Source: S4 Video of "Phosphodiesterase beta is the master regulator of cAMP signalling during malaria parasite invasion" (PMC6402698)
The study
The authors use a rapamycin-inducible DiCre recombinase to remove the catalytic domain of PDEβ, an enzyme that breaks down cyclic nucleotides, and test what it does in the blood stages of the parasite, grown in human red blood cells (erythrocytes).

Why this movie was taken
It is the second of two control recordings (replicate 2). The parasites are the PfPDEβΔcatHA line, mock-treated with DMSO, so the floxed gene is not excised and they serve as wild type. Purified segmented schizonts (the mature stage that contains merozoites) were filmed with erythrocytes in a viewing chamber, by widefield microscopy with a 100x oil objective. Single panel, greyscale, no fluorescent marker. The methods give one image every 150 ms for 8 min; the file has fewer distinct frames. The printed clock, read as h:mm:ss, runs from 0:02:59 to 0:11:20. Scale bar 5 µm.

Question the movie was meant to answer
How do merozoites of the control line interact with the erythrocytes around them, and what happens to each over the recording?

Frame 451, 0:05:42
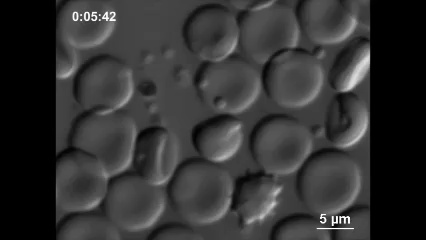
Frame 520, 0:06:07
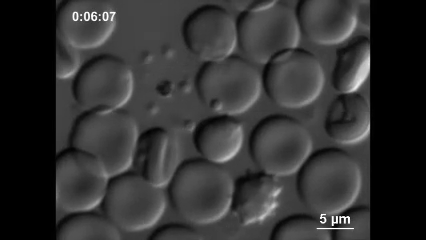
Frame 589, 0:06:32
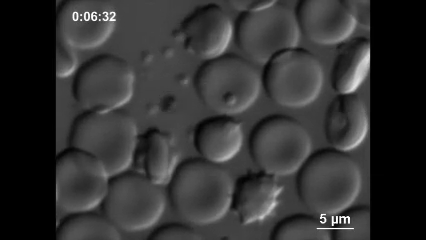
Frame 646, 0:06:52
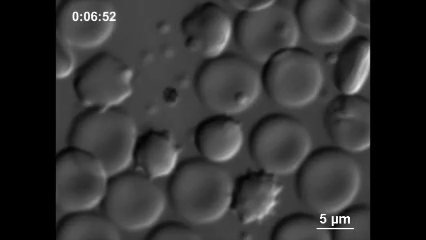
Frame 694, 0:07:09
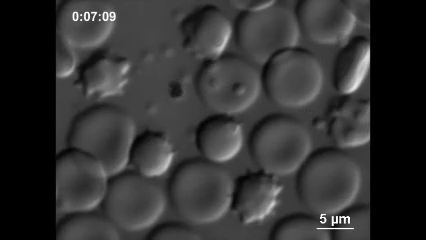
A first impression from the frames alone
Deep cup holds a merozoite-sized body, springs open, then echinocytosis starts about 25 s later. Frames: the cell is deeply cupped from about 0:05:22, with a merozoite-sized feature in the pocket. It springs to a broad disc at about 0:06:39-0:06:42, leaving a crease. It crumples at 0:07:06-0:07:09 and is angular by 0:07:12, with no merozoite attached at onset. Known: echinocytosis often begins about half a minute after internalisation is complete (PMC4344246). Inference: the recoil may mark the end of entry, which would make this a better-timed invasion candidate than my note's 'reversible fold' suggested. The cupped phase, over a minute, is long compared with a typical entry of about 10 s, so it would also imply a stalled or repeated attempt. No internal parasite is resolved.

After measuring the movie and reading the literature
Folded red cell springs open before spiking
One red blood cell, folded into a deep cup after malaria parasites touched it, opened in several snaps and turned spiky about half a minute after the largest, but none of the nine other cells that turned spiky showed such a snap first and no parasite was seen to enter.

What cannot be tested comes first: with no dye, calcium signal or 3D, entry is unseen, and the one identity test available did not find a merozoite in the pocket (0.85, against 0.97 for a known merozoite and 0.89 for a quiet cell), though it separates poorly.

The event itself is real in this one cell. Merozoites touched its left rim from 4:18, it bent at 4:54-5:00, and from 5:22 a deep pocket with a small dark/bright feature was in view. At 6:38-6:39 it snapped to a broad disc, with a local change of 25.9 against 2.7 in a control region. It crumpled at 7:05-7:09, 26-33 s later.

The reading that this recoil ends entry is not supported. The snap was the largest of at least five, and the one at 6:05 was followed by refolding. A crease remained until about 6:51 and the pocket feature grades into it. Merozoites lay at the left rim at 7:02-7:17, so the absence of one at onset is not safe. Across S4, S3, S6 and S7, a large snap shortly before spiking occurred in 1 of 10 clearly spiking cells, and 0 of 2 other cells with equally large moves spiked within 33 s.

The best explanation is elastic release of a merozoite-induced fold, with echinocytosis following on its own clock (inference). In 8 of 8 spiking cells where relief slope could be measured, concavity had lessened before spikes, without a snap. Against this, the S4 lower-left cell kept its groove until spikes began, a non-spiking S7 cell also flattened, and the measure fails for the tipped target cell. So loss of concavity often accompanies early spiking in these cells, no more. The delay of about 130 s from bending to spiking is long against published means, but similar delays occur here in at least two other cells (about 100 and 130 s).

The source paper counts deformation, echinocytosis and invasion per rupture in Fig 4C and, in the passages read, describes no such event. The nearest paper, PMC8206130, already reports folds and a recoil that precedes entry. PMC4344246 gives 31-38 s from completed entry to echinocytosis, which also follows blocked entry, and PMC7644091 finds strong deformations more often in failures. What is left as new is a multi-step release of a long-lived fold in one clipped cell, of low interest.

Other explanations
1. Known recoil BEFORE entry (PMC8206130), about 0.2. For: largest snap then echinocytosis. Against: no internalisation resolved afterwards; 10-11 s of entry plus 31-38 s (PMC4344246) predicts about 40-50 s, not 26-33 s; but echinocytosis also follows blocked entry.
2. Recoil marks the END of entry (first reader), about 0.08. For: 26-33 s is near the published mean of 31-38 s. Against: several snaps, fold persists, no body seen vanishing, no internal parasite, 0 of 9 other spiking cells and 0 of 2 other large moves show the pairing.
3. Echinocytosis triggered by another merozoite at the left rim at about 6:50-7:05, about 0.12. For: bodies are there. Against: only seconds to about 20 s before crumpling.
Pocket body alone: merozoite about 0.45, fold vertex about 0.55. For vertex: always at the junction of fold lines, and it grades into the bright hook. For merozoite: right size, contacts seen earlier.
Splice or focus artefact: excluded for this step by a check.

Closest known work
Nearest: PMC8206130 (opened, passages). Same: folds or ridges, final recoil, rounding, echinocytosis, also when entry is blocked. Differs: recoil there coincides with calcium flux and precedes entry; here the fold lasts over a minute, opens in several snaps, and there is no dye.
PMC4344246 (opened, passages). Same: order of events; 31-38 s from completed entry to echinocytosis. Differs: pre-invasion there 9-13 s on average; here bending to spiking is about 130 s.
PMC7644091 (opened, passages): deformation plus echinocytosis without entry (Type C); failures show more of the strongest deformations.
PMC5333951 (not opened, search result): ligand-induced deformability changes.
Left as new: only the multi-step release of a long-lived fold, in one cell.

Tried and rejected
Template matching, raw and high-pass: known merozoite 0.94-0.97, but folds, quiet cells and old echinocytes 0.87-0.94; cannot prove or exclude a parasite. Right-rim position as size: unusable, clipped cell and detector jumps. Splice, drift or focus as cause of the snap: rejected. S6 movement peak of 10.3 at 119 s: also in a quiet cell at the same frame, so global and not counted as a snap. Following the body across the snap: failed, it grades into the crease. Recovery as a sign of entry: uninformative, still spheroid at the end of the file. My earlier statement that loss of concavity is general: narrowed after the S4 lower-left and S7 counter-cases. My earlier statement that about 130 s from deformation to spiking is unusual: rough times from strong early movement to spiking in S4 lower-left (about 100 s) and S3 bottom (about 130 s) are similar, so it is unusual against published means but not within these recordings. S4 pear-shaped cell and S7 lower cell were left out of the count of ten because clear spiking was ambiguous. Not every original frame could be inspected.

